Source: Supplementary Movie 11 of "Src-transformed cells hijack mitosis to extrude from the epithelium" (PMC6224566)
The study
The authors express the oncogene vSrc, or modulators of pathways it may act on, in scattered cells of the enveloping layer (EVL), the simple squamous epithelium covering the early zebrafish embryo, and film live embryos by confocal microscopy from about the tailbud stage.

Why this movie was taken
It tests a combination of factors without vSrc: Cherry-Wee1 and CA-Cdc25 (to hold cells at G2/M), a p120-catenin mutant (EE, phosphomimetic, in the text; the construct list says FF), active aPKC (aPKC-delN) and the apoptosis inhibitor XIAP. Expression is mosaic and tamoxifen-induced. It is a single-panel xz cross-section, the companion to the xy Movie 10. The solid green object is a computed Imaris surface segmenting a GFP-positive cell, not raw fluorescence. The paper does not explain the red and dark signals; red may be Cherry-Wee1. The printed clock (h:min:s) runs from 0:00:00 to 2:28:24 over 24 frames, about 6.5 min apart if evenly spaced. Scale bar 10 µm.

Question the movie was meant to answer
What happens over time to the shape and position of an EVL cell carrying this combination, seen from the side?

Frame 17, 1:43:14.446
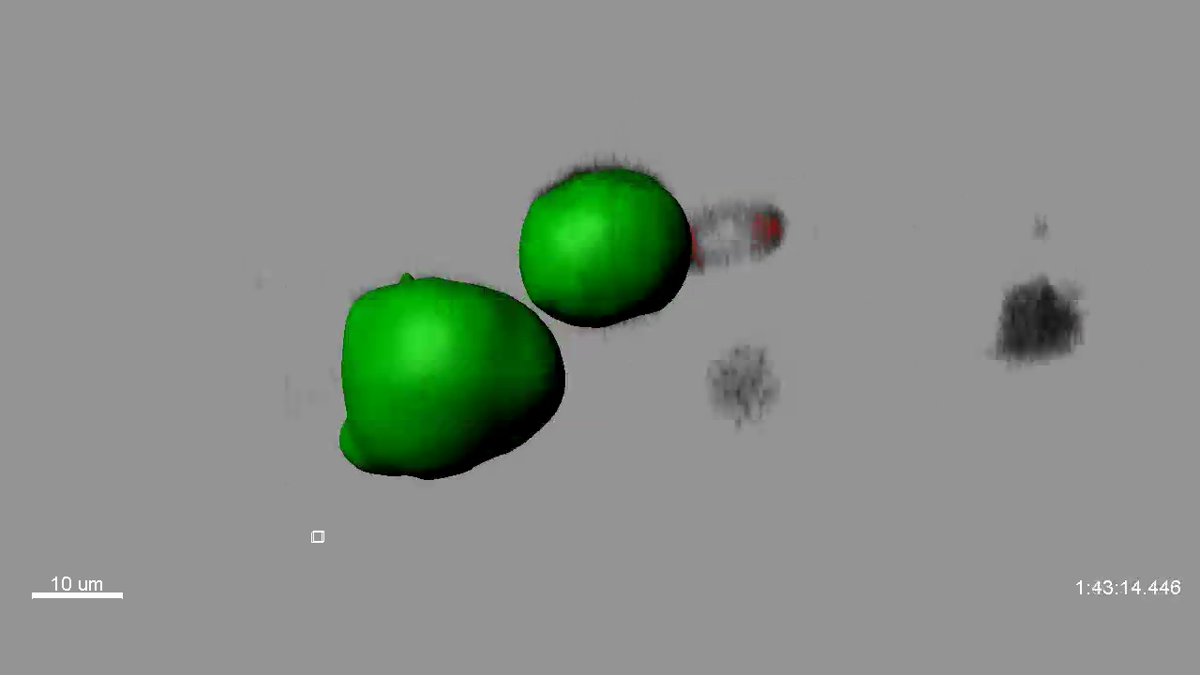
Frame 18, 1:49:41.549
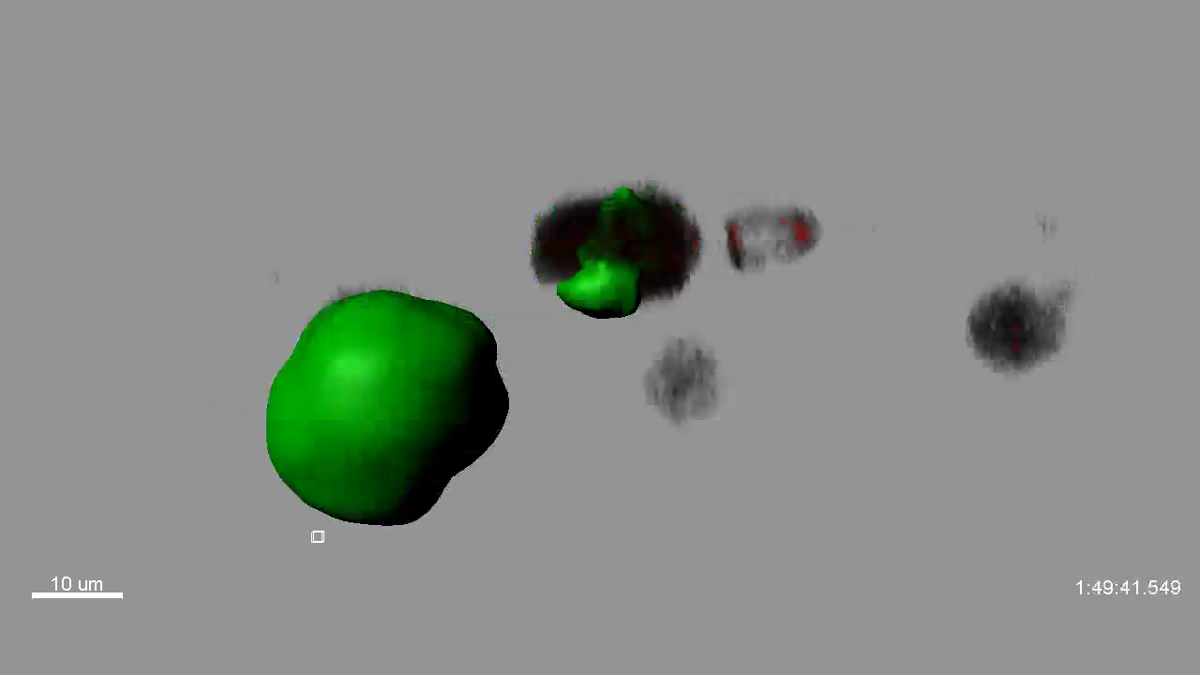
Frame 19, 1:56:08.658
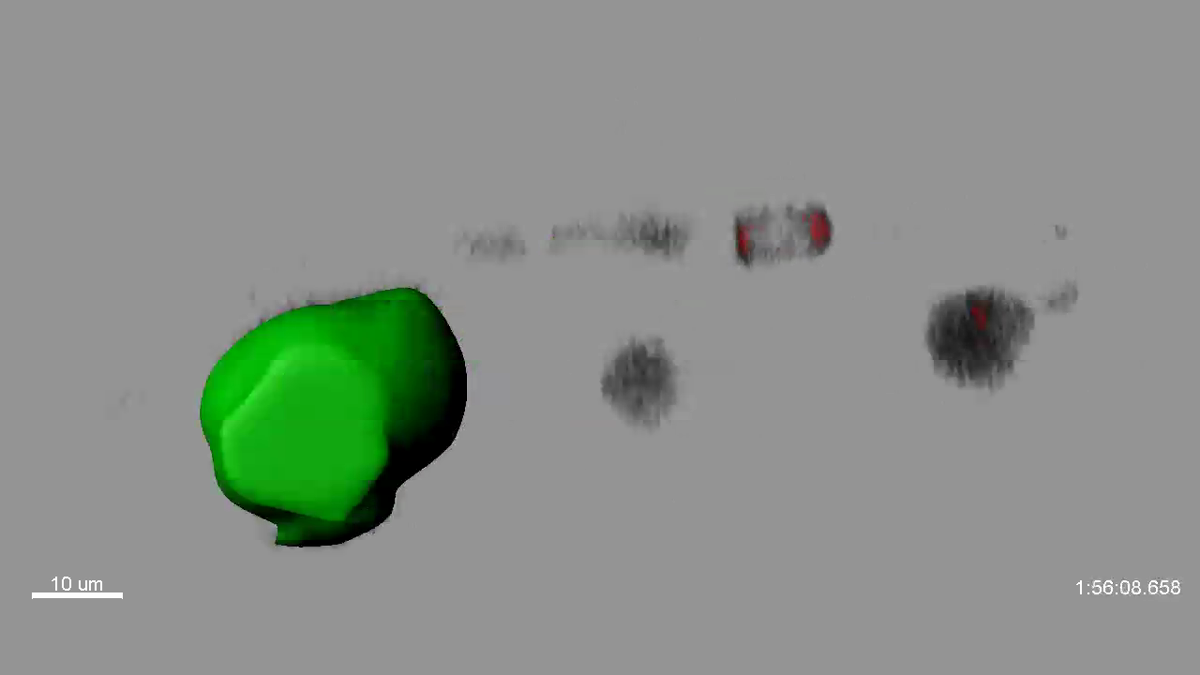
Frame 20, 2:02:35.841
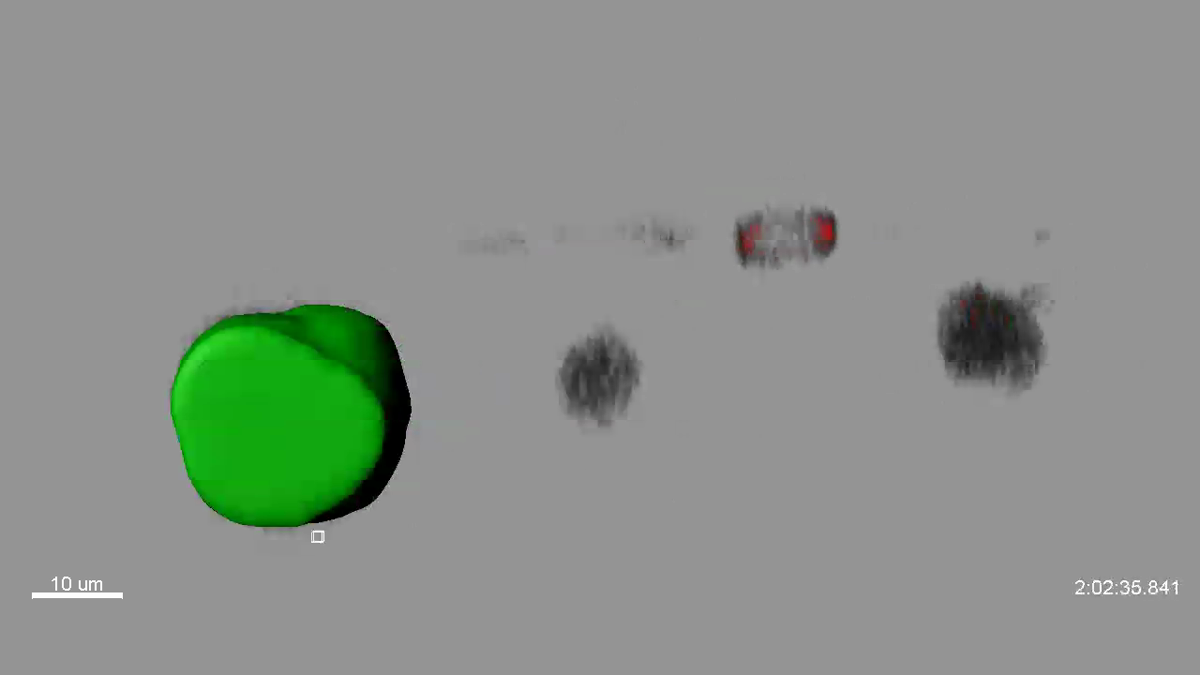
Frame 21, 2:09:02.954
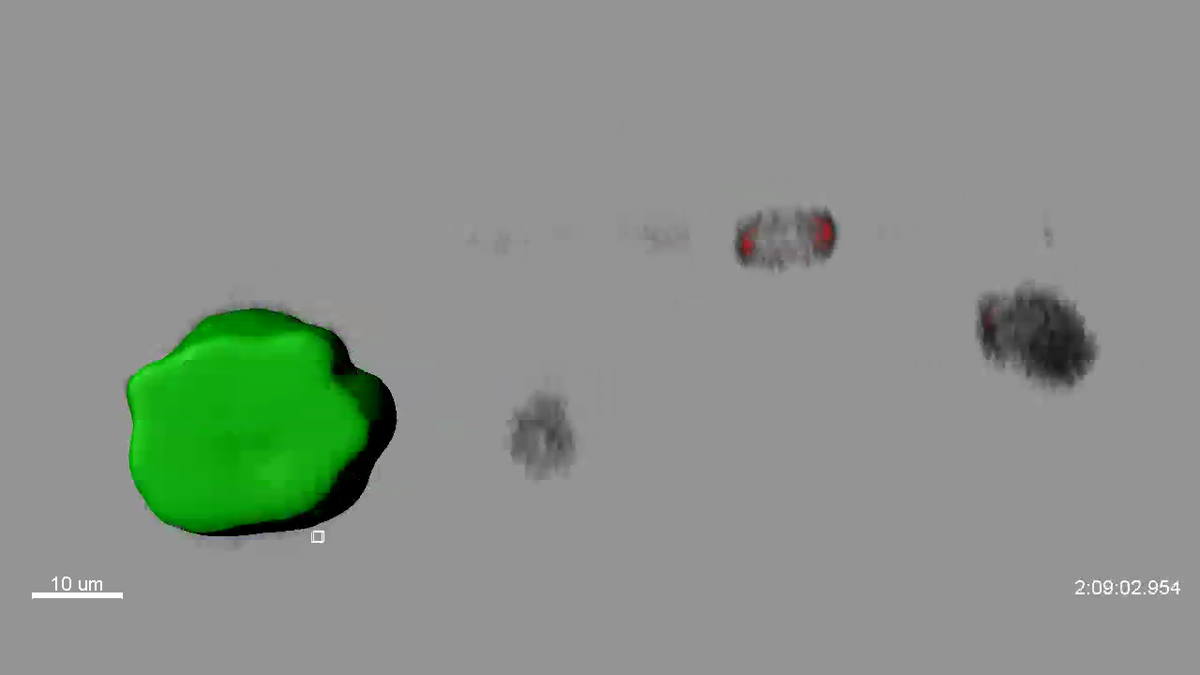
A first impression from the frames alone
The nuclear half empties within minutes of separation while the cytoplasmic half stays intact. The apical surface collapses at 1:49:41, one frame after the neck is gone. By 1:56:08 only thin, fading bands remain at its level. The other body keeps its surface. The notes report that Cherry and GFP fall together face-on, which fits membrane rupture. One would expect the nucleated half to outlive a cytoplast, and XIAP should oppose caspase-dependent death, so the order is surprising. The cause could be failure of the neck wound to reseal, over-tension, or necrosis.

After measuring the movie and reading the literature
Nucleus-bearing half fades after one cell splits
In the one engineered fish skin cell filmed (1 of 1, without the cancer gene), the outer half that holds the nucleus loses most of its fluorescent protein within about 13 minutes of coming apart, probably by leaking, while the inner half stays bright for as long as it can be followed.

First, the limits: this is one cell (1 of 1), with no death dye, no caspase readout in that cell, no raw z-stack and 6.45 min between frames. Cause is untested.

An enveloping-layer cell made to mimic vSrc without the oncogene pinches into an outer (apical) and an inner (basal) body. The first reader saw the apical body vanish just after the neck was lost. In Movie 11 that is the disappearance of a computed surface, which could be a threshold effect. Movie 10 shows the same cell as raw fluorescence with the same clock. The apical body holds the bright Cherry-Wee1 nucleus. Between 1:43 and 1:56 it loses 82% of its Cherry and 71% of its GFP, while the basal body and a neighbour show no such fall. A faint ghost stays in place in xy and z. Bleaching is excluded, and drift, focus or exit from the volume are unlikely.

The best reading is loss of membrane integrity, about 75% likely. Nuclear Cherry was already leaking into the cytoplasm, so it could escape with the rest. Three measurements complicate this. Dimming starts before the surfaces part, though overlap in projection contributes. From frame 18 to 19 Cherry falls 62% but GFP only 30%. And the bodies still touch in xy at frame 17, so rupture and scission cannot be ordered. A failed wound seal, G2/M-linked death, secondary necrosis and local light damage remain open. The basal body is followed for about 45 min and is increasingly cut by the volume edge.

No other cell repeated it: 0 of 3, all vSrc. Only Movie 2 is a fair test; its apical surface persists for 57 min after the split, with a 16% step down. Movie 4 has little time after scission, and the Movie 5 cell sheds only small fragments. They are not matched controls.

The paper says that vSrc apical parts die after extrusion, presumably by anoikis. For the reconstituted cell it says only that the split is independent of cell death, without cleaved caspase-3, and tells reviewers that cells remain alive after it. Fig 9a,b show this apical body at 1:45 and not at 2:00, without comment. Lysis of extruded zebrafish periderm cells within minutes is known in inflammasome death (PMC10328535).

So the order is less surprising than claimed: XIAP inhibits caspases rather than lysis, and fragments without a nucleus can persist (abstracts). What is left is a caveat to 'remain alive' in one cell.

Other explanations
Rivals to lysis (seen as loss of signal):
Surface-threshold artefact only: contributes to the abrupt look, since over 40% of the frame-17 signal is still there at frame 18, but raw Movie 10 shows real loss. Under 5% as whole explanation.
Moved out of volume or focus: ghost at same x, y, z; frame-17 body unclipped (y 168-314). About 5%.
Flattening or re-spreading: height falls to a thin band, but both channels drop below 10% of frame 14 by frame 24. The projection type is not stated, so this is not fully excluded. About 5%.
Apoptotic breakdown without early rupture: XIAP expressed; fixed cells of this genotype were cleaved-caspase-3 negative (Supp Fig 8A); body smooth and round to frame 17. One smaller fragment at frame 19 speaks weakly for it. About 10%. Not tested in this cell.
Causes of lysis, all untested: failed neck seal; G2/M-linked death ('mitotic collapse', or the immediate death that the paper reports in 2 basal extrusions in 5 movies with Wee1, Cdc25 and p120-EE); secondary necrosis; local light damage to a weakened fragment. The data do not rank them.

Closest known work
PMC6224566 (source, opened): same cell. Reports death of vSrc apical parts, presumed anoikis; shows but does not describe the loss in the reconstituted cell. 
PMC10328535 (opened at passages), nearest outside paper: zebrafish larval periderm cells extruded apically after ASC speck formation lyse (DRAQ7), most 5-10 min after illumination. Same: outer embryonic or larval skin layer, loss within minutes. Different: inflammasome-driven, whole cells, no split, dye evidence. 
PMC12341899, PMC7500557 (abstracts only): enucleated cells keep moving or remain measurable, so persistence of a fragment without a nucleus for 45 min is not surprising. 
PMC4337653 (abstract only): crowding-extruded cells later die. 
Left as new: only the order and timing in one cell (apical fragment lost first, within two frames, in a XIAP-expressing non-vSrc split). The limited searches found no paper on that order.

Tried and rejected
Threshold effect only, exit from the volume, flattening, bleaching and display change were checked in raw Movie 10 and rejected or made unlikely as whole explanations. One-threshold segmentation merged the two bodies before frame 18, so a hand-placed fixed disc was used; its frames 14-16 are affected by overlap. Search for the same abrupt loss in vSrc movies found none: Movie 2 apical surface 24,605-29,464 px after the split, with a 16% step down and denting at frames 132-136 that the authors may count as death; Movie 5 extruded cell R 167 to 202 over frames 54-69; Movie 4 apical body bounded to the end, but with little time after scission. These are surfaces or membrane markers, not the cytoplasmic signal used here. First measuring script failed on an import. Six literature searches gave no direct precedent for the order.

